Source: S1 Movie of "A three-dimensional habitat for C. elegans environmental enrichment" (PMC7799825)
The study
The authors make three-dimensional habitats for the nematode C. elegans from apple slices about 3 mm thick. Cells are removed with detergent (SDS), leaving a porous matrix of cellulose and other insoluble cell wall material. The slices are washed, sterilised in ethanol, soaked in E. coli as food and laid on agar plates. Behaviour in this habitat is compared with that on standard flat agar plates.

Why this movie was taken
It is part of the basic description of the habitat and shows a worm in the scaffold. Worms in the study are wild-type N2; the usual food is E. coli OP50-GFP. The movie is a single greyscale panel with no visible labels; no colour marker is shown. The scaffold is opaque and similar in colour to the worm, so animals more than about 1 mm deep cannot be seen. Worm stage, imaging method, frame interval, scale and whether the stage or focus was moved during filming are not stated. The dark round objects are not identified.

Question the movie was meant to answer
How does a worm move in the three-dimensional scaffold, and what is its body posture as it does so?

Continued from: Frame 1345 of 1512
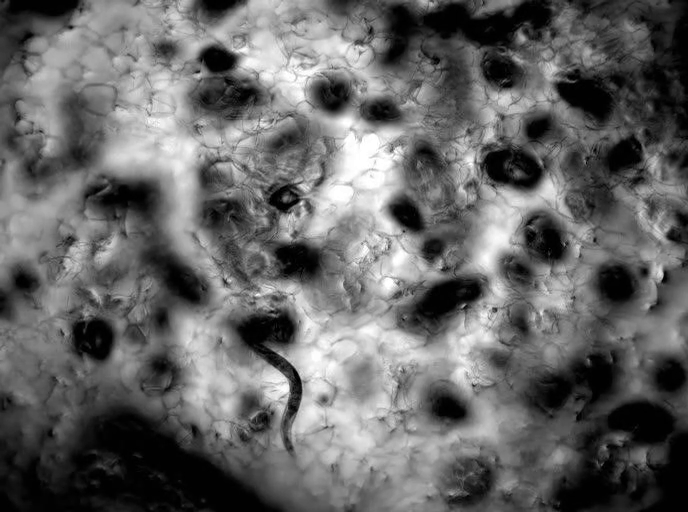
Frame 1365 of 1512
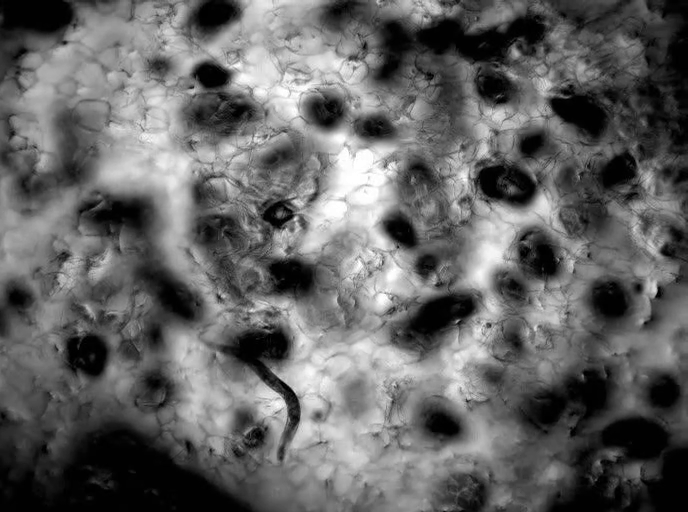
The worm brings its head back into view on the side of the dark body nearer to a separate, elongated dark body, so it has not become trapped or buried there. A blurred, tapering projection appears beside the dark body early in the interval and then persists, while the surrounding walls keep their arrangement. It is probably the head, bent sharply away from the neck, as neck muscles on one side shorten more than their opponents.

The tail draws in by only about 5% of a body length, and the midbody bend stays nearly fixed. The head therefore emerges mainly through a sideways swing, with a little forward crawling, while the trunk serves as an anchor. This favours probing over firm blockage as the reason for the pause, though the edge could still be deflecting the head.

The head probably lay over or under the dark body or along its margin, making deep entry less likely. Its blur beside a sharper trunk suggests a modest tilt in depth, but the translucent pharynx also lowers contrast.

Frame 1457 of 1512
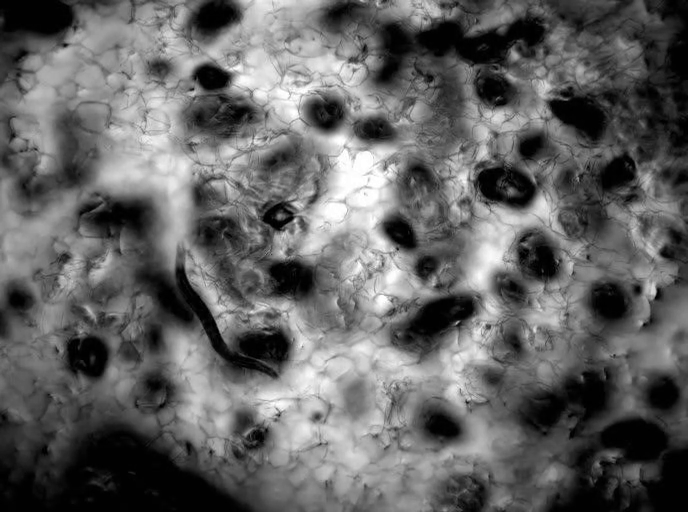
The worm ends its pause and crawls forward past the dark body, then turns along the margin of a separate, elongated dark body. Its head first swings round toward the gap between the two, then briefly hooks over the elongated body's edge and opens out again as it moves along it, as opposing neck muscles probably alternate. The tail barely moves at first, then advances in two quicker spells separated by a slower one, gaining a little over half a body length.

The bend beside the dark body stays almost fixed while the trunk feeds through it, ending in the rear half as the old tail bend flattens. The low-slip wave has therefore returned, probably with B-type motor neurons again passing curvature backward. This resumption favours probing or a pause over lasting obstruction.

Refocusing sharpens nearly the whole worm, so the head's earlier blur was probably mostly focus, weakening my suggestion of a tilt in depth. The worm is sharp while the elongated body beside it stays blurred, so the two probably lie at different depths. The pale tip fades at the end, but entry into the elongated body is not shown.

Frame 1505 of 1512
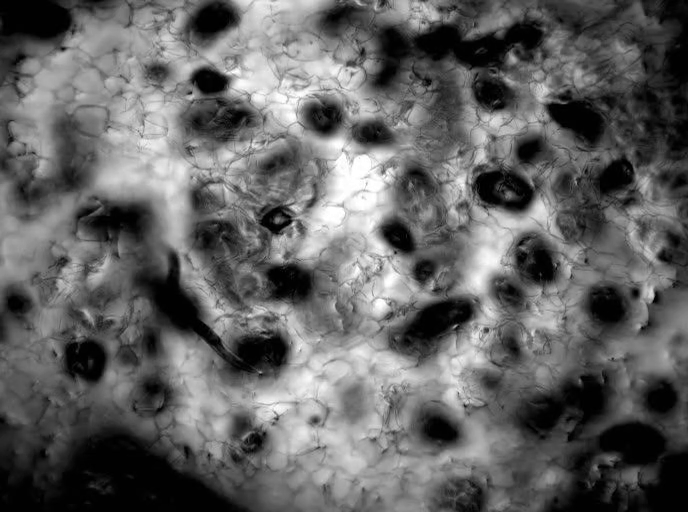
The worm steers its front across the elongated dark body while its tail keeps creeping forward. Early on, the front leans toward that body as muscles on that side probably shorten. The anterior trunk then swings across its margin quite quickly and merges with it, after which little changes. The tail draws in by about 10% of a body length, yet the tip ends slightly behind its earlier position, so the body takes up that length by bending, or perhaps by tilting in depth.

The rear keeps to its old path beside the rounder dark body and straightens, but the front leaves its track sideways. Walls therefore guide the worm less firmly here than in the low-slip runs, probably because it lies on an exposed face. The tip stays visible beyond the elongated body, so the worm overlaps it without shown entry; whether above or below is hidden. Overall, this worm crawls mainly by shallow S-waves, interrupted by one deep turn, head probing, pauses and short reversals.

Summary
The worm crawls by passing alternating body-wall muscle contractions backward along its pressurised body, while the scaffold probably resists sideways slip. Times are frame numbers because the interval is unknown. It runs about one and a half body lengths (1–106), slows, folds into a sharp U (127–172), then runs more than two body lengths (189–377) with a pause to probe a dark body (205–229). It probes with its head (377–497), reverses (497 to about 538), then resumes (by 589–633). It reaches the vascular-like strand, stalls with its head hidden (821–921), and backs out, mostly at 952–970. It returns, its head tip shows at the far margin by about 1120, and its whole body is across by 1257. It then pauses at a dark body (1269–1345), advances again (1365–1457), and ends lying across a smaller, separate elongated dark body. B-type motor neurons probably drive the runs and A-type the reversals. During runs, bends often stayed almost fixed against the walls while the body fed through them.

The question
The movie answers this partly. It clearly shows crawling in shallow S-waves with little slip (1–106, 589–633, 1133–1257), interrupted by a deep turn (127–172), head probing (377–497), pauses and reversals (497–538, 952–970). Worms on agar also move with little slip (PMC2430527), so this wave alone does not set the scaffold apart. The worm usually spans several emptied cells rather than fitting inside one, and most trunk postures look roughly planar. The head uses depth more clearly: its tip sharpened and faded while nearby walls stayed equally sharp (481–505, 553–616), although other fading was focus (989–1045, 1365–1457). Travel over, under or through the strand cannot be distinguished. Sharpness of the whole worm while nearby structures blur (633, 1257, 1457) suggests an exposed face. One worm, without scale, timing or an agar comparison, cannot establish typical three-dimensional behaviour.

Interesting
First, the worm retreated from the strand, then crossed it (873–1257). Its head slid sideways along the near margin while backing out and along the far margin while crossing (1120–1135), which argues against a tight tunnel. Approach angle, contact or a reversible choice could explain the different outcomes. The sequence is clear, its cause uncertain. Many worms, including nose-touch mutants, could be tracked at strands.

Second, between 1045 and 1133 the worm advanced while almost straight. It may have rolled, turning its bends toward the viewer, as swimming worms slowly rotate their bending plane (PMC6040744); very shallow waves are an alternative. My confidence is low. Two-angle or fast volumetric imaging, with muscle-quadrant reporters, would show its roll.

Third, several pauses came at dark structures (205–229, 377–497, 829–921, 1269–1345), but it also slowed away from them (106–127). Gas edges could alter traction or oxygen, or bacteria could collect there and slow crawling. The pauses are visible; the association may be chance, since these structures are common. Pause rates could be compared with chance in degassed and ordinary scaffolds, with OP50-GFP mapping food and pharyngeal imaging detecting feeding.

